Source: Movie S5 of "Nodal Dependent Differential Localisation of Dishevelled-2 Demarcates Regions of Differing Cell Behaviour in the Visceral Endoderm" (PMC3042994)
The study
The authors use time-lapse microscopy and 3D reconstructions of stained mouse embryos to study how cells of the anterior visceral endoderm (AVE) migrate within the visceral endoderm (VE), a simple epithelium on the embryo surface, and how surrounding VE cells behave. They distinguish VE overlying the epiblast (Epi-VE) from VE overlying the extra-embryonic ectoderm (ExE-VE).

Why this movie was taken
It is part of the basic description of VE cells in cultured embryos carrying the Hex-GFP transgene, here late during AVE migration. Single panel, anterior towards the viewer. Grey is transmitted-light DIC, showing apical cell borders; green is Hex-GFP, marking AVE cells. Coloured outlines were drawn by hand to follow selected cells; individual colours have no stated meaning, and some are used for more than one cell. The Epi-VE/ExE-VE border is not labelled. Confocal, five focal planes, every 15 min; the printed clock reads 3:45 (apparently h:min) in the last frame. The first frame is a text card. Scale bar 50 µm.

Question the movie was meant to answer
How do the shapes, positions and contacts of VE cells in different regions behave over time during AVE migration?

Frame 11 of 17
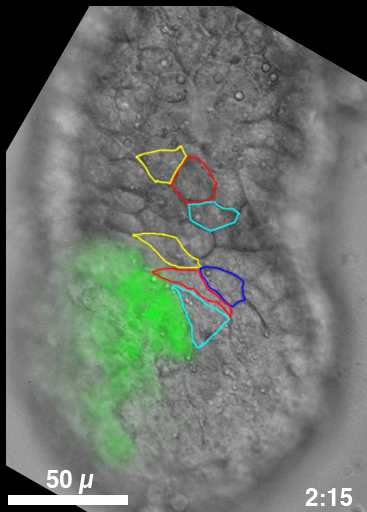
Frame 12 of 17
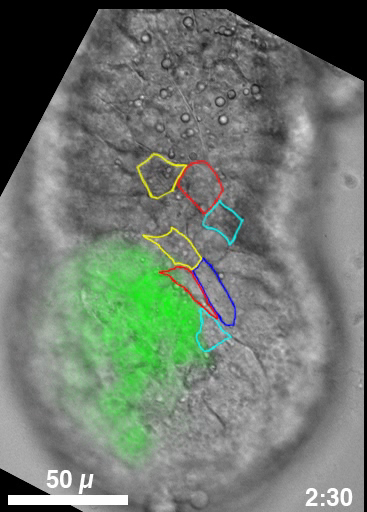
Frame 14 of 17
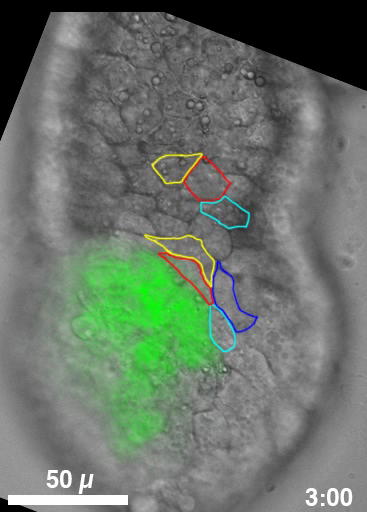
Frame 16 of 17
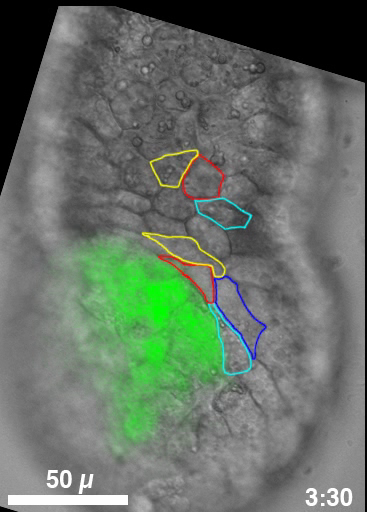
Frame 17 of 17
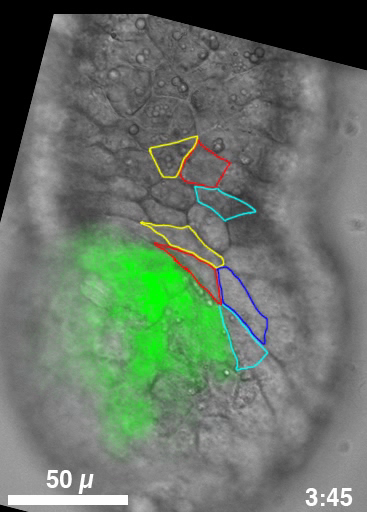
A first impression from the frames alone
The exchange may stall at a persistent four-way, rosette-like vertex. Seen: from 2:45 to 3:45 the strip-like cell tapers onto the place where the flank cell and far neighbour join. The Hex-GFP domain lies against the other side. The strip–flank contact shrinks to about a point but does not clearly resolve, while the flank–far-neighbour border grows from about 15 to 25 µm. Established: multicellular rosettes have been described in the VE and linked to orderly AVE migration (PMC3274502). Inference: this exchange may leave a long-lived high-order vertex instead of finishing a four-cell swap. If the strip and flank cells did separate, the far neighbour would gain direct contact with the AVE. A persistent vertex beside the AVE could absorb deformation while the sheet stays sealed.

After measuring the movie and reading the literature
Four cells meet near a point beside AVE
In one group of cells, two endoderm cells at the edge of the migrating signalling centre touch only by a sliver too short to measure for the last hour of the movie; a long-lived four-cell junction is possible but not shown, and the visible neighbour exchange had already gone through.

What cannot be done comes first: whether four cells truly share one point cannot be decided here. Hand-drawn lines about 1.2 µm wide cover the junction, and frames are 15 minutes apart. There is one such junction in one embryo.

As the anterior visceral endoderm reaches the extra-embryonic border, neighbouring cells are squeezed and exchange contacts. The cells here are a strip-like cell, a flank cell, a far neighbour and the Hex-GFP domain. The strip–flank contact falls from 30 µm at 2:15 to 11 µm at 2:30 and about 4 µm at 2:45, then stays flat for five of five frames. Synthetic cells of similar shape show that a true point would read 3.5 ± 0.4 µm. The real contact is therefore about 0-1.2 µm, indistinguishable from zero in two of five frames.

A second measurement points the other way. At a true four-way point the far neighbour should lie about 1.0 µm from GFP; it lies 2.2-3.4 µm away in five of five frames, as if a 1.6-2.9 µm edge separated them. GFP blur at a sharp corner was not modelled and could widen that gap. In frames 13 and 16 the strip's tip looks blunt, in 15 and 17 point-like.

Two parts of the first reading need correcting. The visible exchange does not stall: flank and far neighbour, apart until 2:15, share about 20 µm by 2:45. What is unresolved is a possible second exchange that would bring the far neighbour onto the AVE, and nothing shows that it began. And four cells are not a rosette as the later paper defines it. Any role in absorbing deformation or keeping the sheet sealed is untested.

Earlier tracing is uneven: the flank outline more than doubles in area in one interval, and identity around 2:00-2:15 is only moderately secure.

In Movie S3, four non-AVE cells also come close to a point, but by eye their pairing switches: one pair in six of ten frames, the other in three, one undecided. Persistence therefore repeats in none of two movies. The ExE-VE cells there are not a clean negative, with near-point contacts in two frames and contact changes between frames 6 and 7.

The source paper describes exchange and distortion and prints the final configuration in Fig 2D without comment. PMC3274502 already reports frequent four-cell junctions in this tissue, and rosettes never seen to resolve. At best this adds one unproven lifetime for a known arrangement.

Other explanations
1. True four-cell vertex lasting at least 1 h, about 0.15-0.2. For: strip–flank contact compatible with zero in 2 of 5 frames and close to it in 3 of 5; four-cell junctions are frequent in fixed VE (PMC3274502). Against: blue-GFP gap too wide in 5 of 5 frames; a near-point S3 junction changed partners between frames, so opening and closing could be missed; Hex-GFP can come from basal projections overlapping neighbours (movie legend), so its edge need not be apical.

2. Tracing or identity error that changes the conclusion, about 0.1. For: at frames 10-11 cyan jumps 131 to 304 µm² while red falls 285 to 215; overlap of old red with new cyan is 0.24, against 0.36 red-red and 0.38 cyan-cyan. Against: in frames 14-17 each cell overlaps itself at 0.49-0.72.

3. Multicellular rosette, below 0.05: four cells only; the rosette paper requires five or more.

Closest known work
PMC3274502 (opened), nearest: same group's tissue, DIC and 15 min imaging. Four-cell junctions frequently observed in fixed VE; rosettes (five or more) form by intercalation in the Epi-VE (five rosettes in five embryos imaged 2-7 h), none seen resolving; 8% of 51 fixed rosettes include Hex-GFP cells. Left as new, if real: the lifetime of a four-cell vertex on the AVE margin, from one unproven example.

PMC11500814 (opened): model of stalled exchanges at fourfold vertices, citing 15-40 min persistence in Drosophila. Same concept, different tissue.

PMC11511681 (keyword search of the text only): no match for rosette, vertex or intercalation.

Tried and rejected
My first calibration used a simplified shape and put the contact at 0.8-2 µm; the more realistic one lowers it to about 0-1.2 µm. My earlier statement that S3 ExE-VE cells mostly keep ordinary corners is narrowed after viewing all 16 frames. Automatic fills of S3 failed, and outline gaps mix colours (frame 16 reads 0.4 µm for every pair), so S3 is judged by eye. The frame 12 blue-GFP values conflict (0.6 µm in a check, 5.2 µm) and are not used. The frame 8 blue fill (57 µm²) is wrong and not used. DIC junctions at the vertex could not be read because lines cover them.

